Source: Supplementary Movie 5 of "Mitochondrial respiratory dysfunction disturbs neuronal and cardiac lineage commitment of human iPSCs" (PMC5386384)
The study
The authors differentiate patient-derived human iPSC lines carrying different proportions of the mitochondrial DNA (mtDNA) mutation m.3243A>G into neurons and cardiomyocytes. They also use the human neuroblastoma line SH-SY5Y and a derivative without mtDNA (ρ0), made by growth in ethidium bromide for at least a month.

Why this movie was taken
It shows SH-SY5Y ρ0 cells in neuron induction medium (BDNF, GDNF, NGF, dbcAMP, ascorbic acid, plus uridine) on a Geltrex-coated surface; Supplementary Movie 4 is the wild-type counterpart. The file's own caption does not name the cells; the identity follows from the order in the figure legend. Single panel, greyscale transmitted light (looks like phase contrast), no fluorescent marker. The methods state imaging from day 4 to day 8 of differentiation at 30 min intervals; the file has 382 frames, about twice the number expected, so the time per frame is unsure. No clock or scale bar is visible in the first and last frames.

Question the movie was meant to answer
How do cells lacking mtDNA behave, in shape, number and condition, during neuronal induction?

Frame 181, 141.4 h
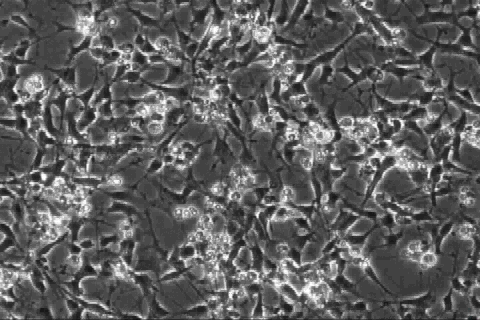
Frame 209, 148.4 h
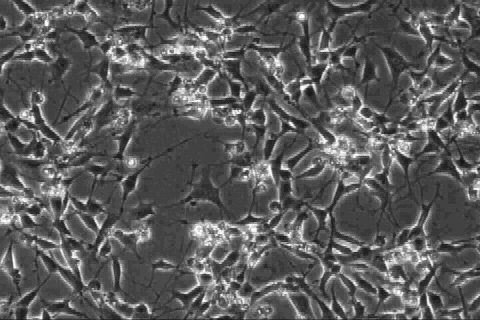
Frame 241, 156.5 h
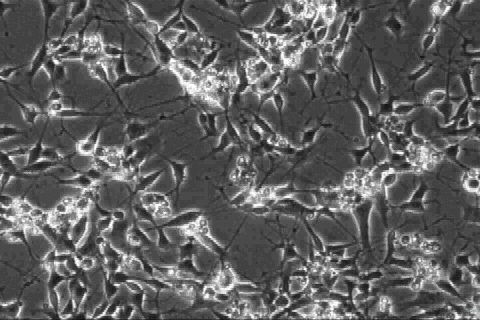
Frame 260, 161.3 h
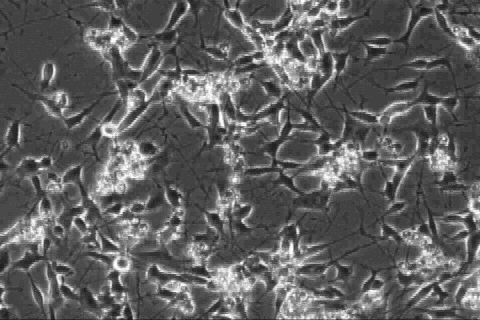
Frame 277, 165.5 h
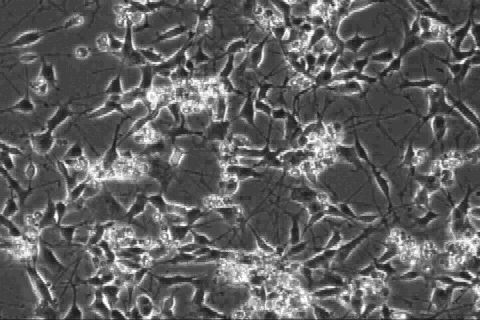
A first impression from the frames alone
The culture changes state at about 142.4 to 142.9 h, and its apparent speed-up could be a change of time base. In the frames, the ρ0 layer is filling in or steady until about 142 h. The refractile area then drops between two views, and afterwards gaps widen, outlast the earlier ones, and successive views resemble each other less. If this was a medium change, it may have removed weakly held ρ0 cells and started the thinning, while the wild-type culture, which breaks at the same frame, kept expanding. The speed-up needs a separate reading: if acquisition restarted with a longer interval, cells would seem to move faster with no change in behaviour. The match of about 191 views to 96 h holds only on average and does not exclude this.

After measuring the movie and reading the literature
Shared day-6 break, probably a feeding
At about 142.5 h bright material is abruptly lost and successive images suddenly look less alike, in both the culture without mitochondrial DNA and the normal one (2 of 2 movies); this fits the scheduled day-6 medium change better than a lasting change of imaging interval, while only the culture without mitochondrial DNA goes on to open gaps.

What could not be tested comes first: there is no acquisition log, unfed well or death marker, and only one field per line. The cause of the break, and whether it started the thinning, remain inference.

The observation itself is real. Between frames 185 and 187 (about 142.4-142.9 h) the rho0 culture loses half its refractile area in one view (0.079 to 0.039), the largest fall in the movie, without losing sharpness. Similarity of successive views drops from 0.470 to 0.266, also the largest fall, and also outside bright clumps. Interlacing was removed first; the encoding change at frame 251 is a separate event.

The similarity break occurs at the same frame pair in 2 of 2 movies. In wild type the step is -0.165, again the largest; refractile area falls from 0.104 to 0.077, but this is only its second largest fall and is weak at other cut-offs. An event shared to the view, 46 h into an experiment fed every other day, is most simply a medium change. Wash-off of loose material and faster movement are inferred; patch tracking supports faster movement weakly in rho0 and not clearly in wild type.

A lasting change of interval is unlikely. It predicts a constant multiple of the earlier interval. The apparent multiple starts near 2 in both movies and decays to about 1 within 12-24 h. Against this reading, outside clumps it stays at 1.6-1.9 for about 12 h, so similarity alone cannot rule out a temporary doubling. Fig. 4c helps: its Day 6 panels are frame 193 and its Day 8 panels frame 382 in both movies, rho0 turned by 180 degrees. That leaves 95-96 intervals before and 95 after, 30 min each, as the Methods state. Labels may have been assigned by counting frames.

After the break the two fields diverge. Wild-type bare area falls (0.069 to 0.041); rho0 bare area rises (0.072 to 0.103, then 0.144 at 6-12 h). But rho0 had its minimum near 131 h and was already creeping up, and the step at the break is not exceptional. Feeding may have hastened the thinning; it did not clearly start it. Debris clearance and clumping also bare the surface, and dark-body counts failed as a cell count.

The paper already reports rho0 death. The nearest other paper opened, PMC3182245, shows that exchange with unsupplemented Neurobasal can kill mature neurons; cells and medium differ. One practical point remains: the rho0 Day 6 panel follows the break by about 1.5 h, so it shows less refractile material than just before (0.052 versus 0.079). The finding is mostly ordinary.

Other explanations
1. Interval lengthened for the rest of the movie (about 3%). Tested by asking which pre-break lag gives the post-break one-view similarity. A lasting change predicts a constant multiple. It falls from 2.2 (rho0) and 2.1 (WT) to 1 or less by 12-18 h and 18-24 h; outside clumps from 1.9 and 1.9 to 1.1 and <=1 by 18-24 h. Control: taking every second view raised it to 1.6-3.9, so the test detects, though crudely, a doubled interval. Second check: Fig. 4c Day 6 panels are frame 193 and Day 8 panels frame 382 in both movies (4 of 4 panels; rho0 ones rotated 180 degrees). That gives 95-96 intervals before and 95 after, 30 min each. Caveat: labels may have been assigned by counting frames.
2. Temporary longer interval or gap (about 12%). Result against my reading: outside clumps the multiple stays near 1.6-1.9 for about 12 h in both movies, close to a doubling. Similarity alone cannot exclude a doubled interval for half a day; only the figure labels and the 30 min Methods statement speak against it. A one-off gap explains the first step only.
3. Feeding contributed to rho0 thinning (about 35%). For: slope of bare area rises. Against: minimum was 12 h earlier, the step is unexceptional, n = 1 field, no unfed well.
4. rho0 decline proceeds independently, feeding only punctuating it (about 60%). For: WT fed at the same view covers more (bare 0.069 to 0.041); paper reports rho0 death. Against: no death marker.
5. Focus, splice or interlace artefact (about 3%): rho0 sharpness unchanged, encoding change is elsewhere.

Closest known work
PMC5386384 (source, opened): same movies; reports feeding schedule and rho0 death, not the break.
PMC3182245 (nearest other paper, opened): exchange with fresh supplement-free Neurobasal killed up to half of mature rat hippocampal neurons, through L-cysteine and NMDA receptors. Same: exchange of a Neurobasal-based medium followed by loss of neuronal cells. Differs: no supplements, primary neurons, a death assay; here N2/B27-supplemented neuroblastoma, WT not thinned.
PMC12647984 (title and abstract opening only): SH-SY5Y rho0 transcriptomes.
Searches for a feeding-induced motility transient and rho0 detachment gave nothing closer; ten searches of open papers do not show absence.
Left as new: only the description of a synchronous break in these two movies, with opposite coverage afterwards (one field per line).

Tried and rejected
Raw frame differences: dominated by interlacing; replaced by de-duplicated views. Stage shift as proof of handling: not exceptional in Movie 5 (the script then failed, rest rerun). Patch steps: few confident matches and no consistent WT rise. Dark-body counts: fall 2-12 h after the break in both lines (rho0 319 to 221, WT 274 to 190) although WT visibly fills in, so not a cell count. Apparent interval multiple: decays, against a lasting change, but stays near 1.6-1.9 outside clumps for about 12 h, so it does not exclude a temporary one.

